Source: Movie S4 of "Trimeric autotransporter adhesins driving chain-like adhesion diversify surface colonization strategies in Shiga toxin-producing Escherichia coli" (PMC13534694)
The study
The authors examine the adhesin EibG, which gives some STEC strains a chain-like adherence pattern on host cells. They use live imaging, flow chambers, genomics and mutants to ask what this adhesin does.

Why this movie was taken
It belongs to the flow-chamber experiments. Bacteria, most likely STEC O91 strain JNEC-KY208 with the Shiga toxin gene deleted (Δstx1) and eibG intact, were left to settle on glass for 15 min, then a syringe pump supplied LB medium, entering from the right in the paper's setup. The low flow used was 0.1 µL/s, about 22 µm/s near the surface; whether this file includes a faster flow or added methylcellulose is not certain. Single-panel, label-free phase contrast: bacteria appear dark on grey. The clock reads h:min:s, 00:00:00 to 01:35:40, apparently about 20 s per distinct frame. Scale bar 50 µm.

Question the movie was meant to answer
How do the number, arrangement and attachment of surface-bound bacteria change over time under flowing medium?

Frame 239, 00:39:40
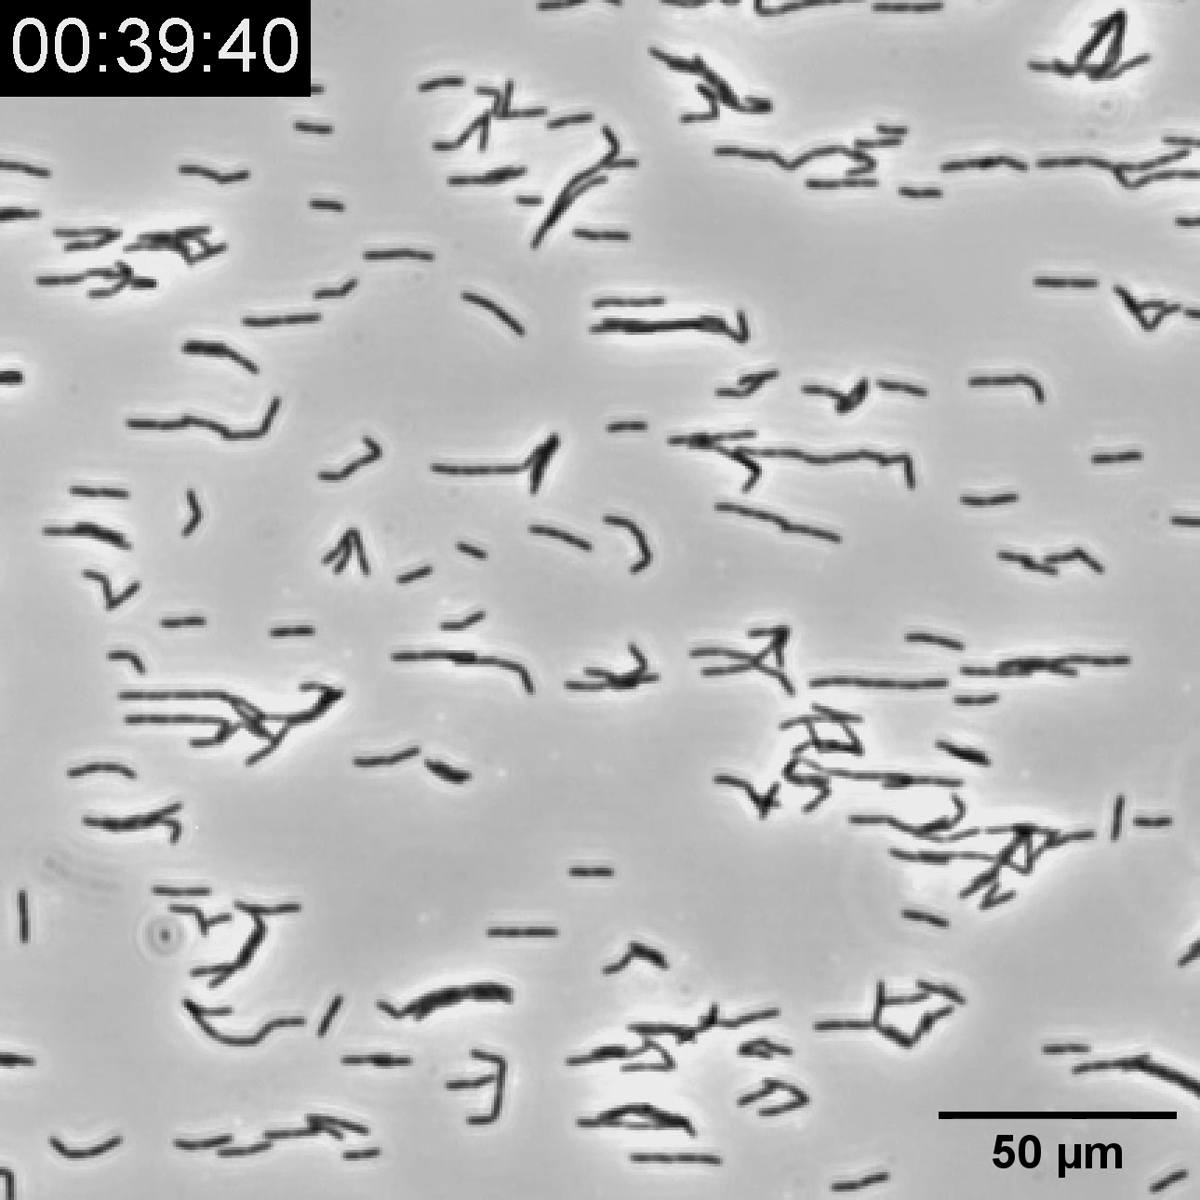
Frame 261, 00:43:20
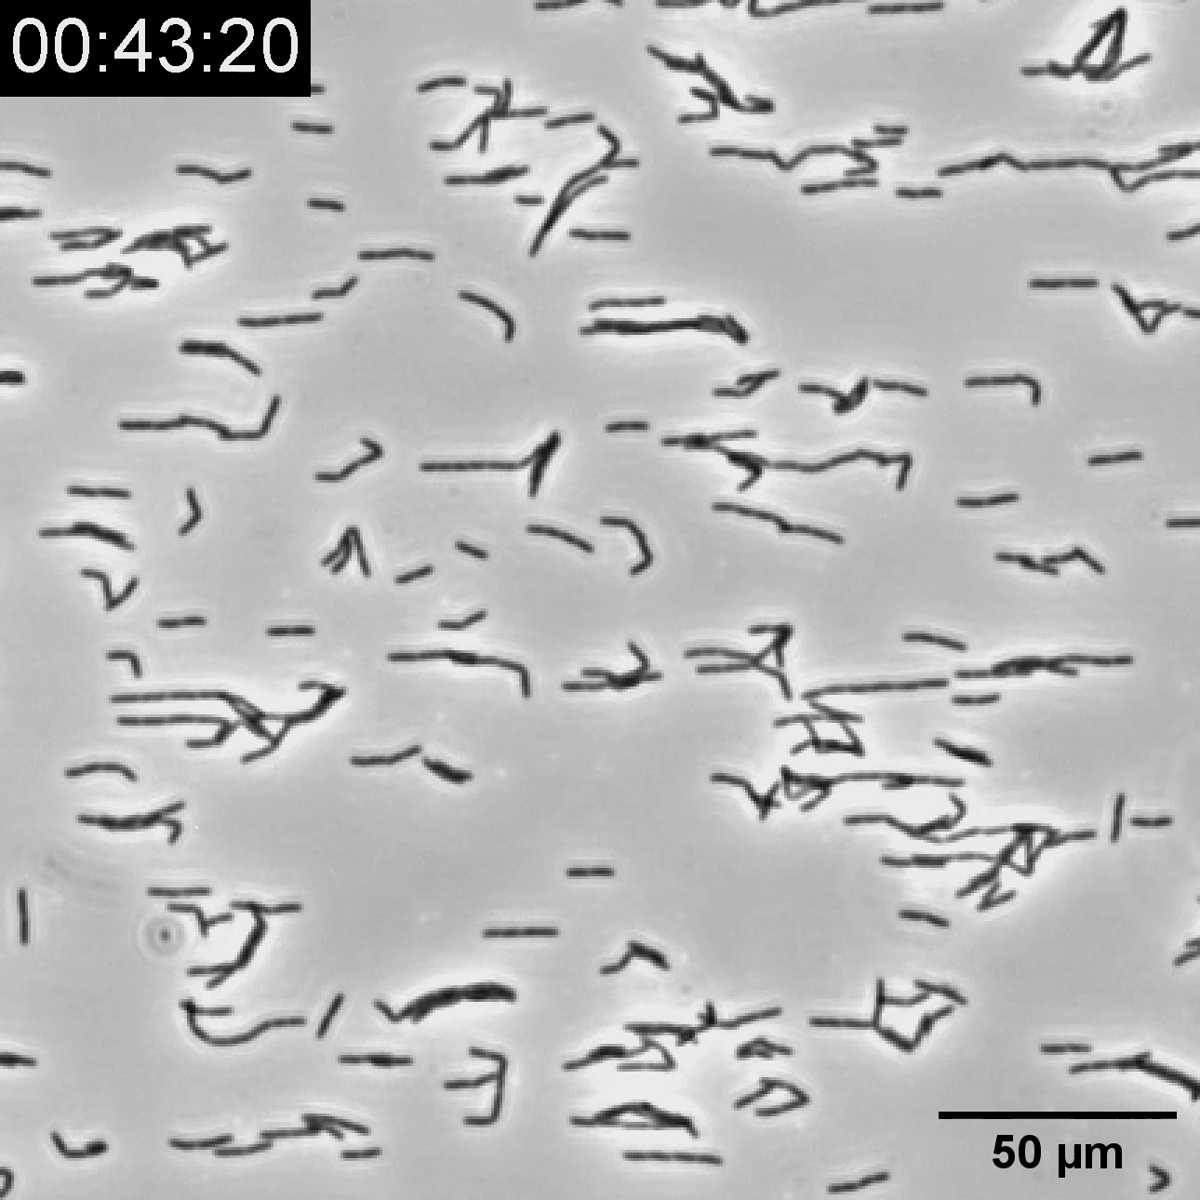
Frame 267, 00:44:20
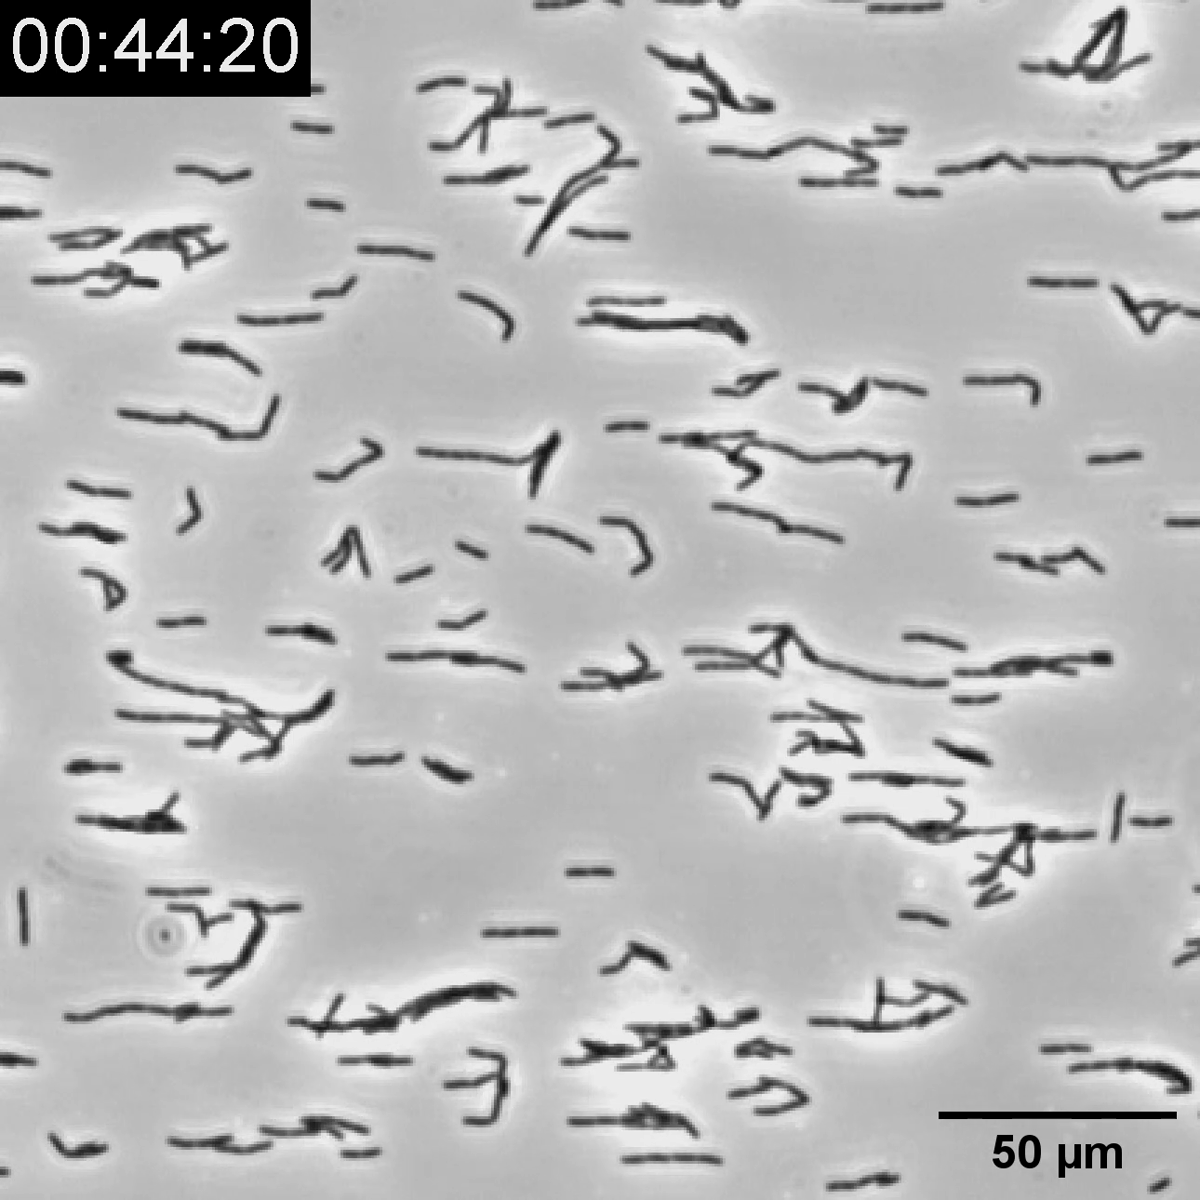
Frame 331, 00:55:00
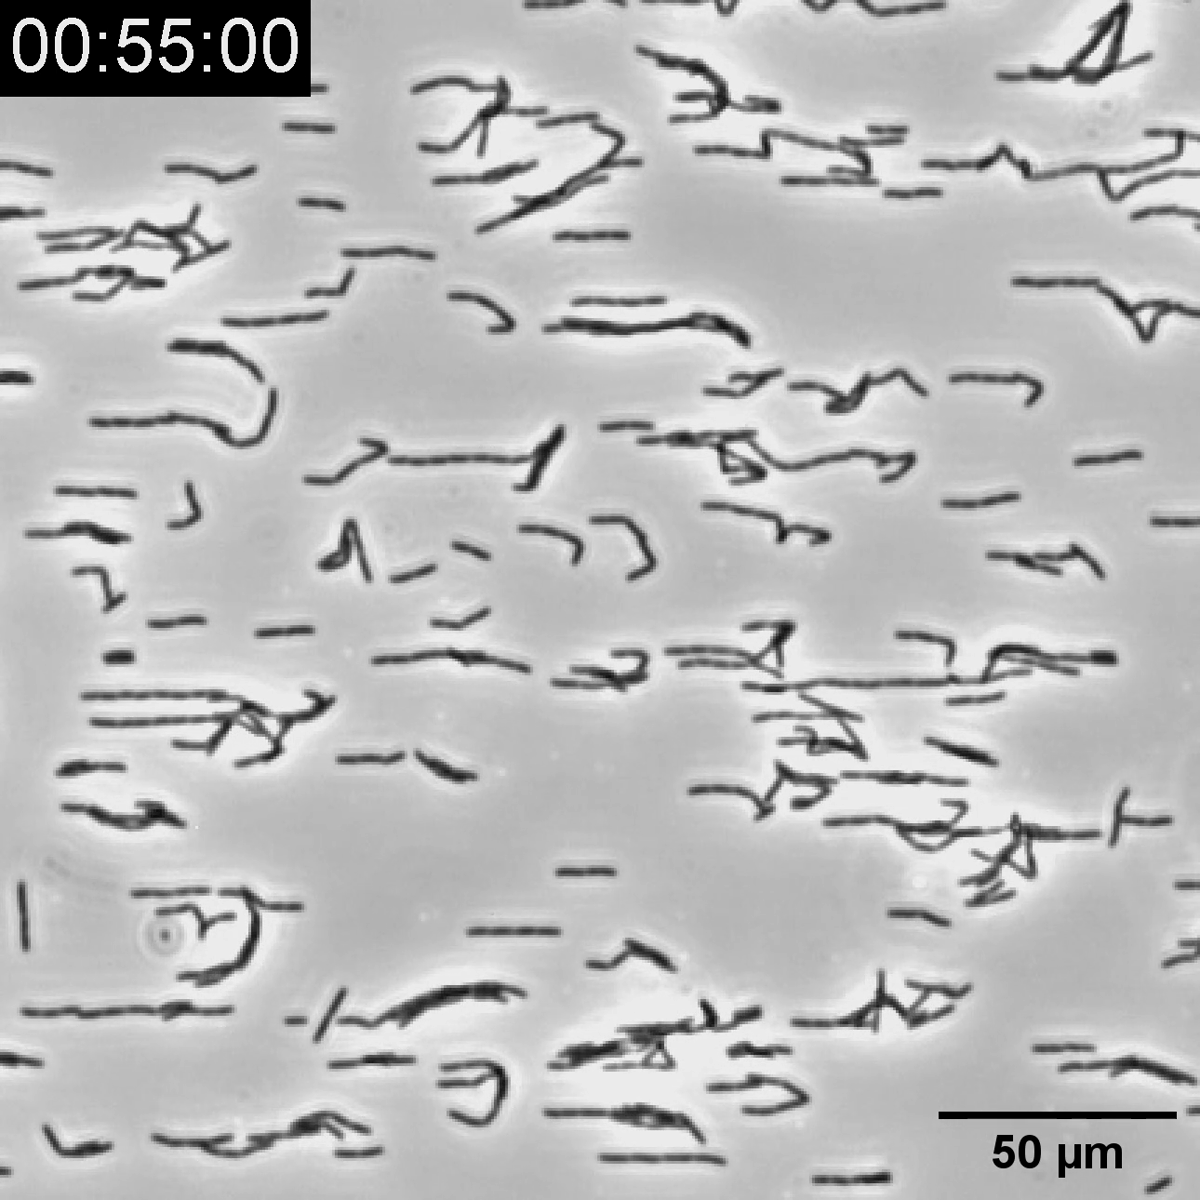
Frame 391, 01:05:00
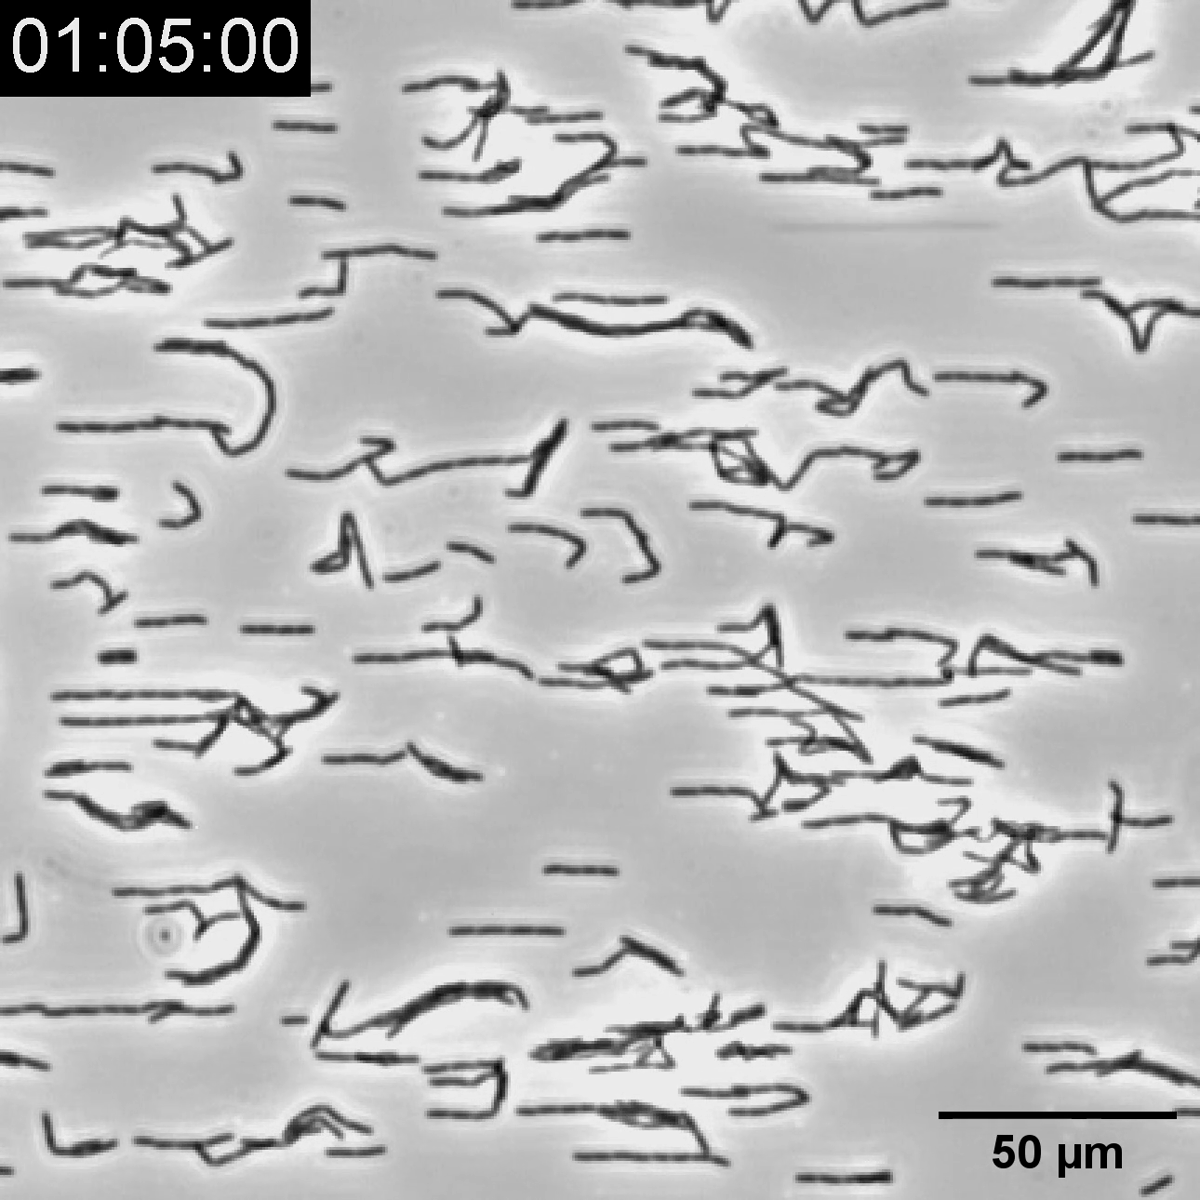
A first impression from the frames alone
Two separate founders join end to end, act as one chain for about 50 minutes, then part. Seen: two rods separated by bare glass at frame 1 grow until their ends meet at about frames 197-214. They then look like one chain, form a stub at the meeting point (frames 279-443), and are clearly separate again by frame 525, where the upstream piece is a loop-bearing chain and the other a small wedge. Inference: this joint is not a sister link, so it reports the strength of a newly made contact. It survived about 50 minutes of growth and several flow disturbances, then failed, while the straight lineages nearby stayed joined. Contact could also be simple jamming without a bond.

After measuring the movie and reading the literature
Touching chains stay joined; one snaps elsewhere
Two bacterial chains grown from separate cells met end to end and stayed together for nearly an hour; in this single parting the first break was most likely inside one family's chain beside the new joint, and the stump clung to the other family for at least 20 seconds before it too let go.

Untested first. No flow movie without eibG exists in this set, the cells are unlabelled, and I have no break rate for sister links. Cause and relative strength therefore remain open.

What is seen. Two rods on one slant, separated by bare glass, grow until their ends meet just after frame 197. The meeting point kinks, becomes a stub and is turned downstream. The pair stays continuous to frame 520, about 53 minutes, through the disturbance near frame 264. The first reader's sequence is right.

Where it breaks. Between 520 and 521 the thin neck to the right of the stub disappears, about 3 um from it. At the same frame a tail appears downstream, hinged where the tips lay together, and one side of the loop drops from double to single darkness. By 524 the tail is gone. The simplest account is that a link within the right-hand family snapped and its stump swung round, still held by the other family, then let go. The wedge is about a fifth lighter than that family's share and the left chain keeps its share, but growth varies between founders by more than this, so the images carry the point. This was the first reader's refuting test and it most likely applies. The new contact also failed, second, at least 20 seconds later.

How general. I found five clean end-to-end meetings, four here and one in MOESM8. Four of five are still joined at the last frame, the MOESM8 pair after flow steps of 6.5 and 22 mm/s. The focal pair is the only parting, so the break site rests on one event. Against ready sticking, two brief contacts came apart: 79/88 within about a frame and 85/89 within about 20 frames. Attachment of both chains to glass could explain much of the persistence.

What is known. The movie descriptions identify this file as Movie S5, with methylcellulose at 0.78 Pa, and MOESM8 as Movie S4. The paper reports breakage at constrictions and at 0.78 Pa. Swiatek and colleagues (PMC12511318) showed EibG contacts are homotypic and enriched at poles, so contact between founders' poles is expected to stick. What remains new is a live record of a few such joints and one break beside one of them. The view that such joints are weaker than sister links is not supported; that they are as strong is not shown either.

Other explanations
1. The non-sister joint failed first (first reader). For: the pieces end as roughly the two founders, and the stump did leave the other chain soon after. Against: the gap opens about 3 um right of the stub and a hinged tail appears. 15%.

2. Jamming, overlap or glass adhesion with no cell-cell bond. For: both chains stick to glass; two brief contacts did not hold; no deletion control. Against: a tail held only at its far end for at least 20 s while moving with the loop; the MOESM8 joint kept together through 6.5 and 22 mm/s, although glass adhesion alone could also do this. 35% (concerns the bond, not the break site).

3. The neck and tail belonged to the left founder. Against: the left object keeps its expected mass (1136 against 1143), semi-quantitative; the neck is single width and runs into the wedge. 8%.

4. Compression or splice artefact. Against: local event, whole-frame change at 521 is ordinary (1.3 against 5.4 at 531), clock continuous. 1%.

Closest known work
Nearest opened: PMC12511318 (passages). Same: EibG contacts are homotypic and enriched at poles, adhesin-free cells do not join chains, so pole contacts between founders are expected. Different: passages read show no live joining of two founders, no joint lifetime and no break position.

PMC13534694 (source, opened): same strain, chamber and breakage; no non-sister joints in what I read.

Abstract only: PMC6668479, Ag43 self-recognition in autoaggregation; PMC6519844, model of enchained daughters with breaking links; PMC13506060, single-width chains buckling as they lengthen in liquid crystal.

Left as new: a live record of a few founder-to-founder end joints under flow (5 clean pairs) and one break beside such a joint.

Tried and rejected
A first zoom used the wrong crop (discarded). The founder tracker listed 52 new contacts but called the focal pair still in contact at 575 because label stayed on the loop; its lifetimes are not used, only candidates. The six contacts it called ended before frame 553 were viewed: 79/88 and 85/89 are brief touches that parted; 77/85 was in a moving tangle; 120/127, 12/14 and 9/10 are crowded tangles with no clear separation. Side-on or three-way tangles (144/145, 88/90, 84/85, 103/106, 110/111) were not counted as end joints; the 40/41 crop missed its contact. The choice of clean pairs was by eye and not blind. Growth and split counts are noisy. No comparison of joint and sister-link break rates was achieved.

